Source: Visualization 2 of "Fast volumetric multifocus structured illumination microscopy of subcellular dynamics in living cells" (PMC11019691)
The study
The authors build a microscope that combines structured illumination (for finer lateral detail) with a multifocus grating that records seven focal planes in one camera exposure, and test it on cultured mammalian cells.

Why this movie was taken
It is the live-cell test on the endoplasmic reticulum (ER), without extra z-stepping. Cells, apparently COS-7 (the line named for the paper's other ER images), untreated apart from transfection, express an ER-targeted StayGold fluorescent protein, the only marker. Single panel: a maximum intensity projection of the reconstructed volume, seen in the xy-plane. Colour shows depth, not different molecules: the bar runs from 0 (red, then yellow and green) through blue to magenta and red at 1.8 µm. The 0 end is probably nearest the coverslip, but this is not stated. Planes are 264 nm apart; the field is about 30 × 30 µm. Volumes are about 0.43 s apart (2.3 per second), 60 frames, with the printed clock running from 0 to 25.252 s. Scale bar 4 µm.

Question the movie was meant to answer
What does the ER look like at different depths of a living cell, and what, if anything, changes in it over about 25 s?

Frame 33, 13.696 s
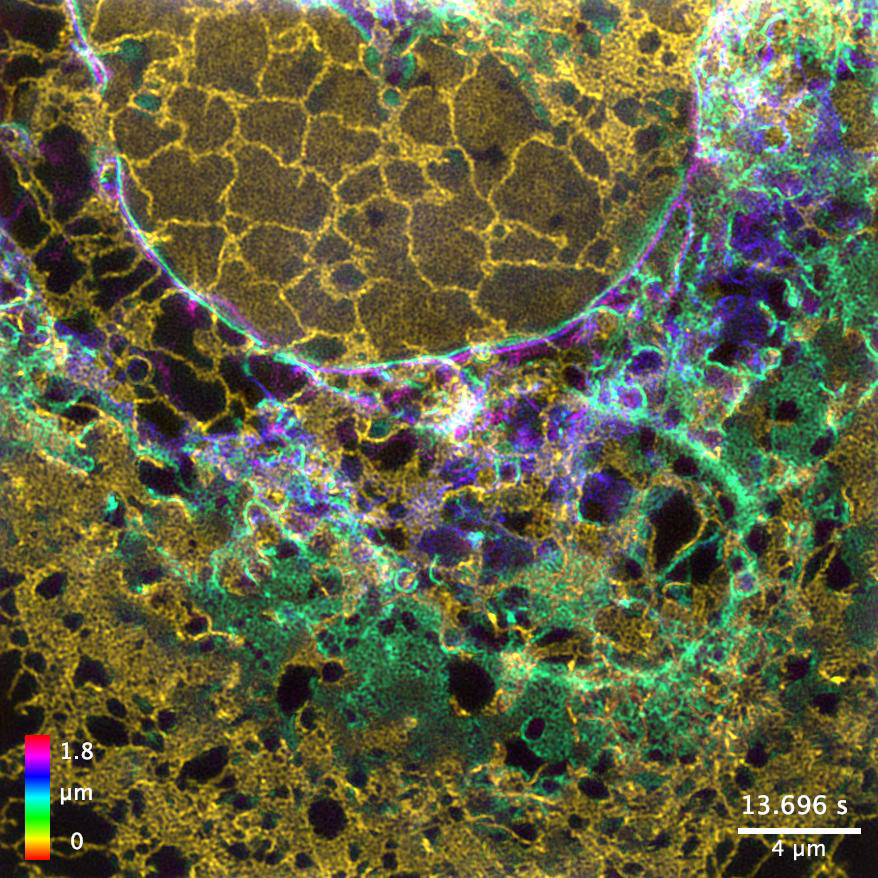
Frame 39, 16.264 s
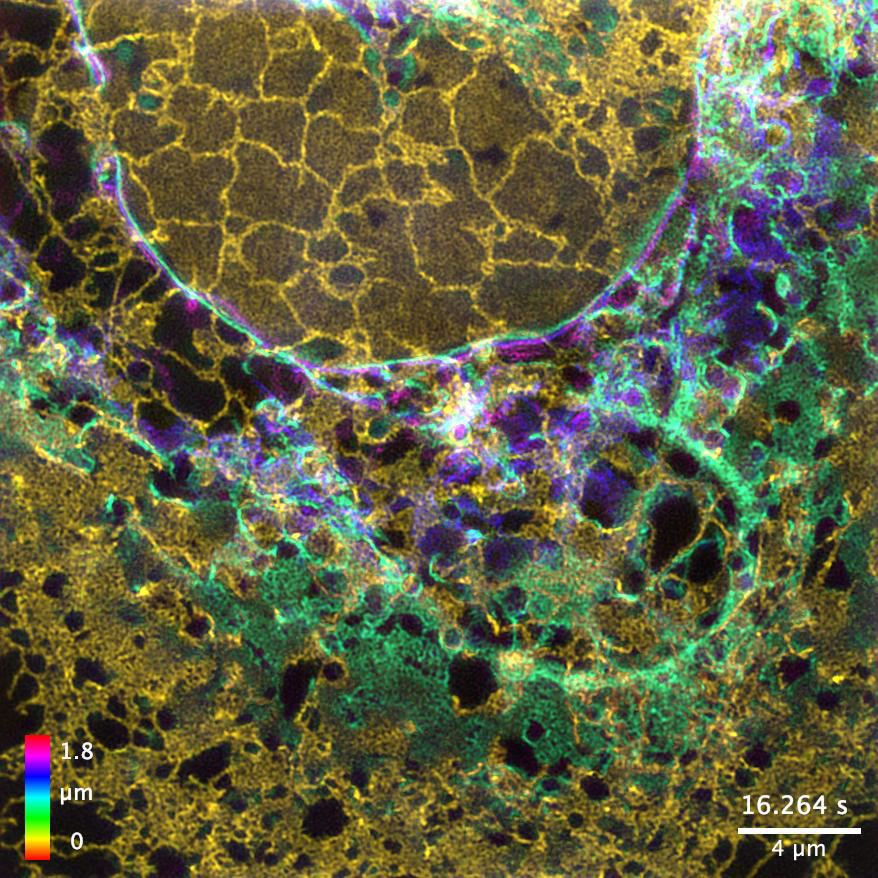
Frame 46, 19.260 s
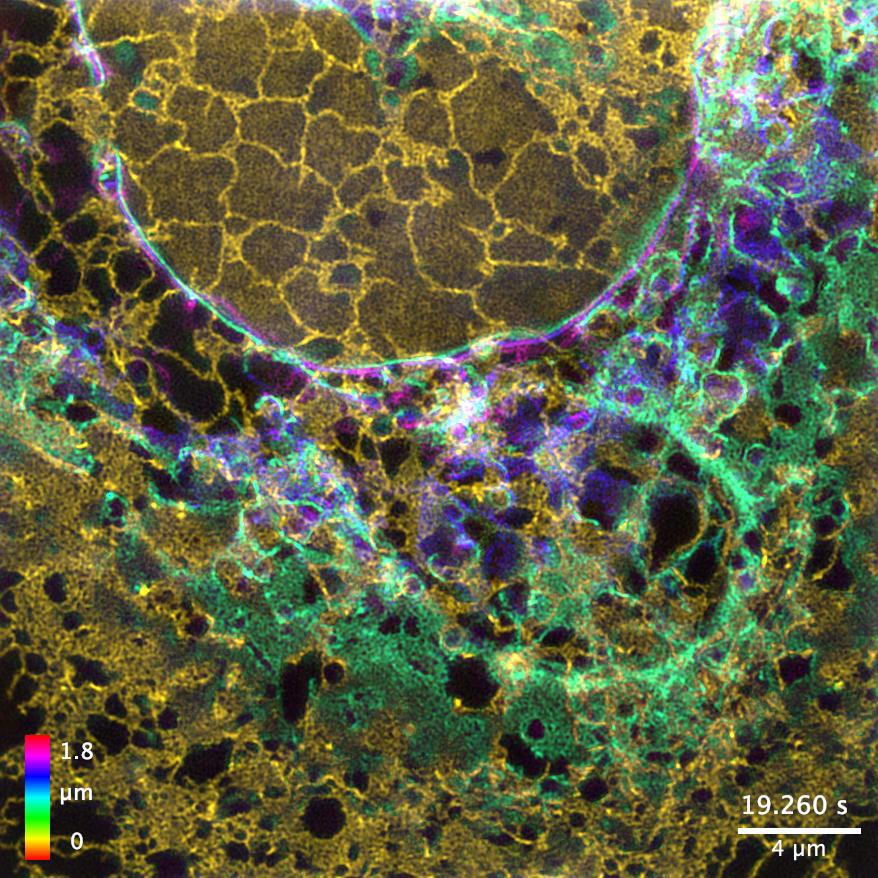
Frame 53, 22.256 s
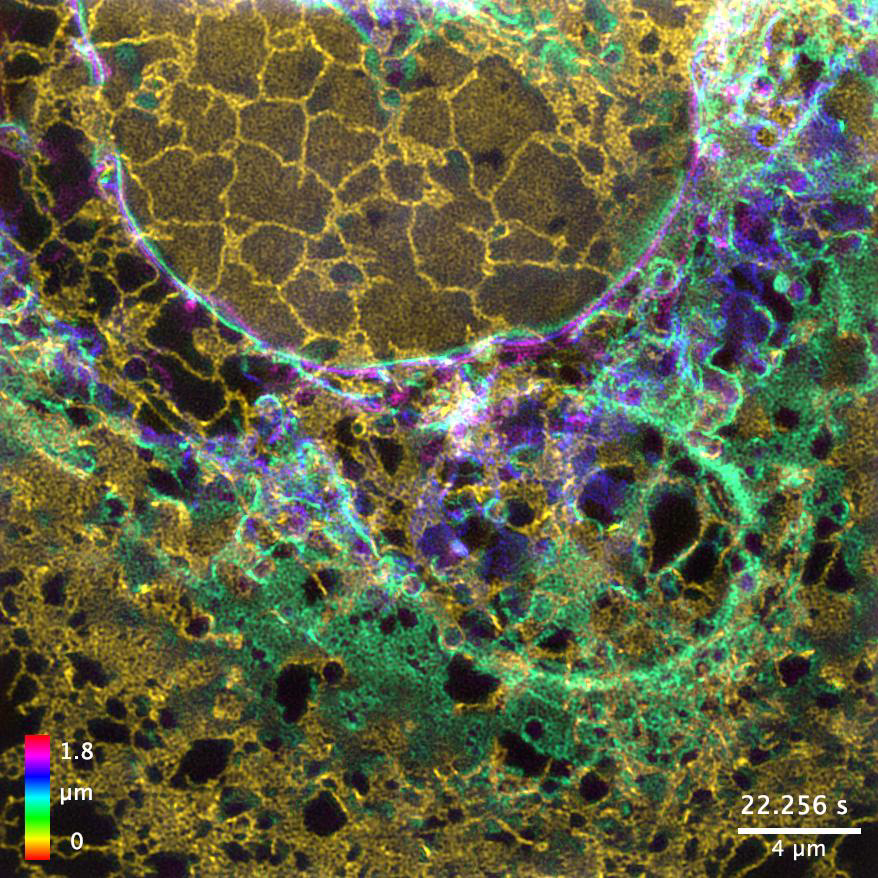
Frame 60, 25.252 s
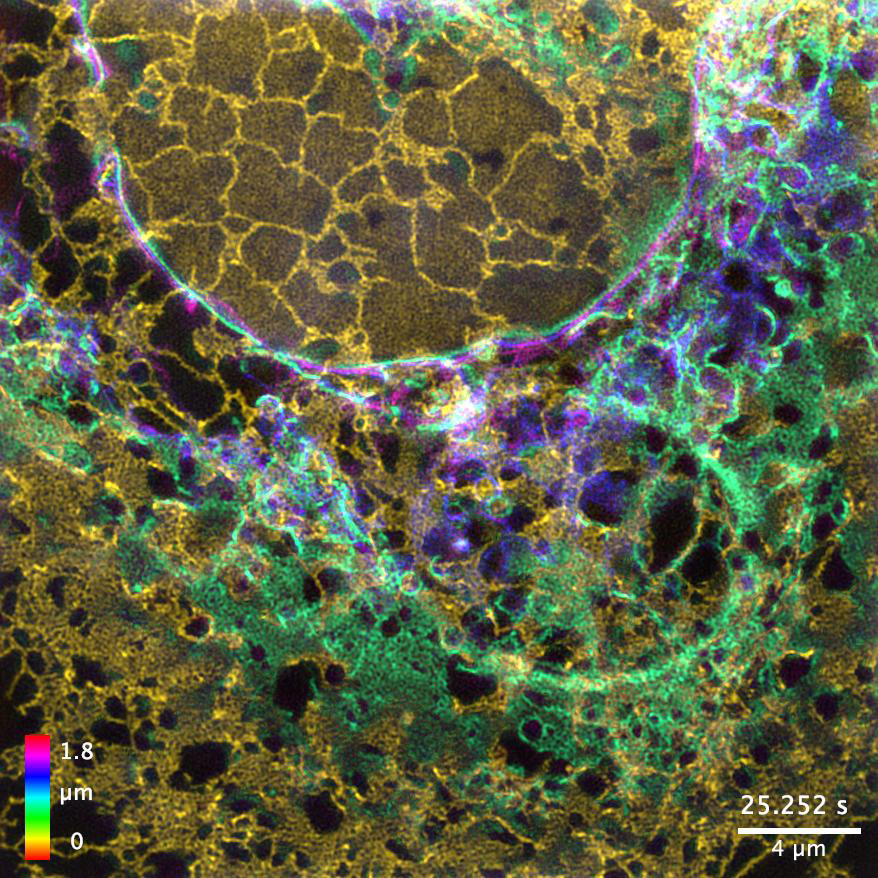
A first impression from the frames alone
The curved ER band lengthens into a nearly continuous arc around the perinuclear organelle zone. Seen: early on the band is clear mainly beside the cavity, and its outer continuation is patchy. From about 12-16 s, and most clearly at 16-24 s, the same curve continues as a smooth mid-depth band to a bright node next to a large marker-free body. The notes record that the band persists and broadens, but not that its arc becomes more complete. Inference: ER may be collecting along an existing curved boundary, such as a bent microtubule or filament bundle or the edge of a Golgi or endosome cluster. One smooth curve over several micrometres is hard to explain by independent tubule jostling. The general mid-depth brightness gain after 16 s could exaggerate it.

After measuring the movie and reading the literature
ER arc was there from the start
In one cell, a curved band of endoplasmic reticulum about 18 micrometres long already rings a crowded zone beside the nucleus when the movie starts; it stands out a little better later, but we could not show that it lengthens.

The decisive test, normalising each focal plane separately, could not be run: only a colour-coded projection was available. This is one arc in one cell in one movie, with no second ER movie and no second label.

The endoplasmic reticulum here forms a curved band around a crowded zone beside the nucleus. It runs 18 µm from beside the large cavity to the bright node near the lower-left dark body, on a circle of about 4.4 µm radius. Most of its course is visible in the first volumes. None of 60 displaced copies of the curve was as continuous (maximum 0.65 against 0.79), so the band is a real structure.

Did it lengthen? In the colour most selective for its depth, the fraction standing out from both sides was 0.79 at the start and 0.78 at the end. The longest unbroken run went from 6.6 to 5.6 µm. Erasing 4 µm artificially lowered the fraction by 0.14, so a gap of that size would have shown in that measure. The outer bottom part lost contrast until about 9 s and recovered by about 20 s, a swing no larger than in the displaced copies. That recovery may be what the first reader noticed.

Other measurements point the other way. In green, which mixes depths, outer coverage rose from 0.58 to 0.70 and a blue-limited measure also rose; about 5% and 2.5% of 80 displaced copies did as much. The green ridge brightened by 10% in the outer bottom part and on the cavity side, matched by 5 and 3 of 80 copies, and became more even. These tests were several, uncorrected, and made on overlapping copies within one field.

Two ordinary changes account for part of this. In the lower-right part the ridge barely brightened (183 to 187) while the tissue inside it darkened (112 to 81). Across the field mid-depth colour grew and bottom colour shrank: mid-depth signal around the arc rose 16%, close to the 10-20% along its outer parts. Focus change, uneven bleaching and real rearrangement cannot be separated here.

So the arc is seen, its lengthening is not shown, and slight local gathering is neither shown nor excluded. Its cause is untested. Known ER-microtubule links, perinuclear vimentin and bright sheet edges are candidates only.

The paper's Fig. 3C already shows the arc; its text mentions general remodelling without describing it. I score this as an ordinary, persistent perinuclear ER boundary.

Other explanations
1) ER gathers modestly along a hidden boundary (first reader), about 0.2. For: green gains above. Against: teal coverage does not rise, and teal ridge gain is ordinary among decoys (19 and 29 of 80). Separate planes are needed to decide.
2) Slow axial drift, unequal plane bleaching or display scaling makes the whole change, about 0.15 alone and perhaps a contributor. For: field-wide yellow-to-teal shift, including bottom ER far away (teal 12 to 19). Against: red over the nucleus is flat (107 to 106). Not separable in RGB projection.
3) Bent microtubule bundle, vimentin or Golgi edge explains why the arc is there: compatible with either account, untested, no second marker. Visualization 1 shows curved bundles in another cell only.
4) Chance alignment of tubules: rejected for this arc (0.79 against decoy maximum 0.65 of 60).

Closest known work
Nearest: PMC8732269 (opened, passages): CLIMP63, KTN1 and p180 link ER to distinct microtubules and set asymmetric perinuclear ER. Same: perinuclear ER has an organised, organelle-positioning layout. Differs: U2OS knockouts; no curved band followed over seconds in passages read. PMC10505911 (opened, passages): vimentin with RNF26 confines perinuclear ER and endolysosomes; no arc in passages read, and no vimentin label here. PMC6314542 (opened, passages): COS-7 STED; sheet edges and tubules brighter than flat sheet; no large arc in passages read. PMC11019691 (opened): same field, general remodelling only. PMC4930482 and PMC6019657: seen in search results only. Left as new: only the tracing of one arc in one cell, and its small green-channel gain.

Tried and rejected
Rejected: chance alignment, lateral drift and repeated frames, growing saturation as the main cause (at most about 0.75% of pixels in any channel, near stable). Cavity-side widening not distinguished from decoys. First report called the lengthening an artefact; withdrawn because the added decoy test found green ridge gains near the top of decoys. Could not be run: per-plane normalisation (only a colour projection available), repeat in another ER cell, second labels, microtubule depolymerisation. Limits: hand-drawn starting curve; approximate depth unmixing; non-independent decoys; thresholds chosen by me; regional ratios of 0.96-1.03 in a check included the arc, so a check used an arc-excluded reference.

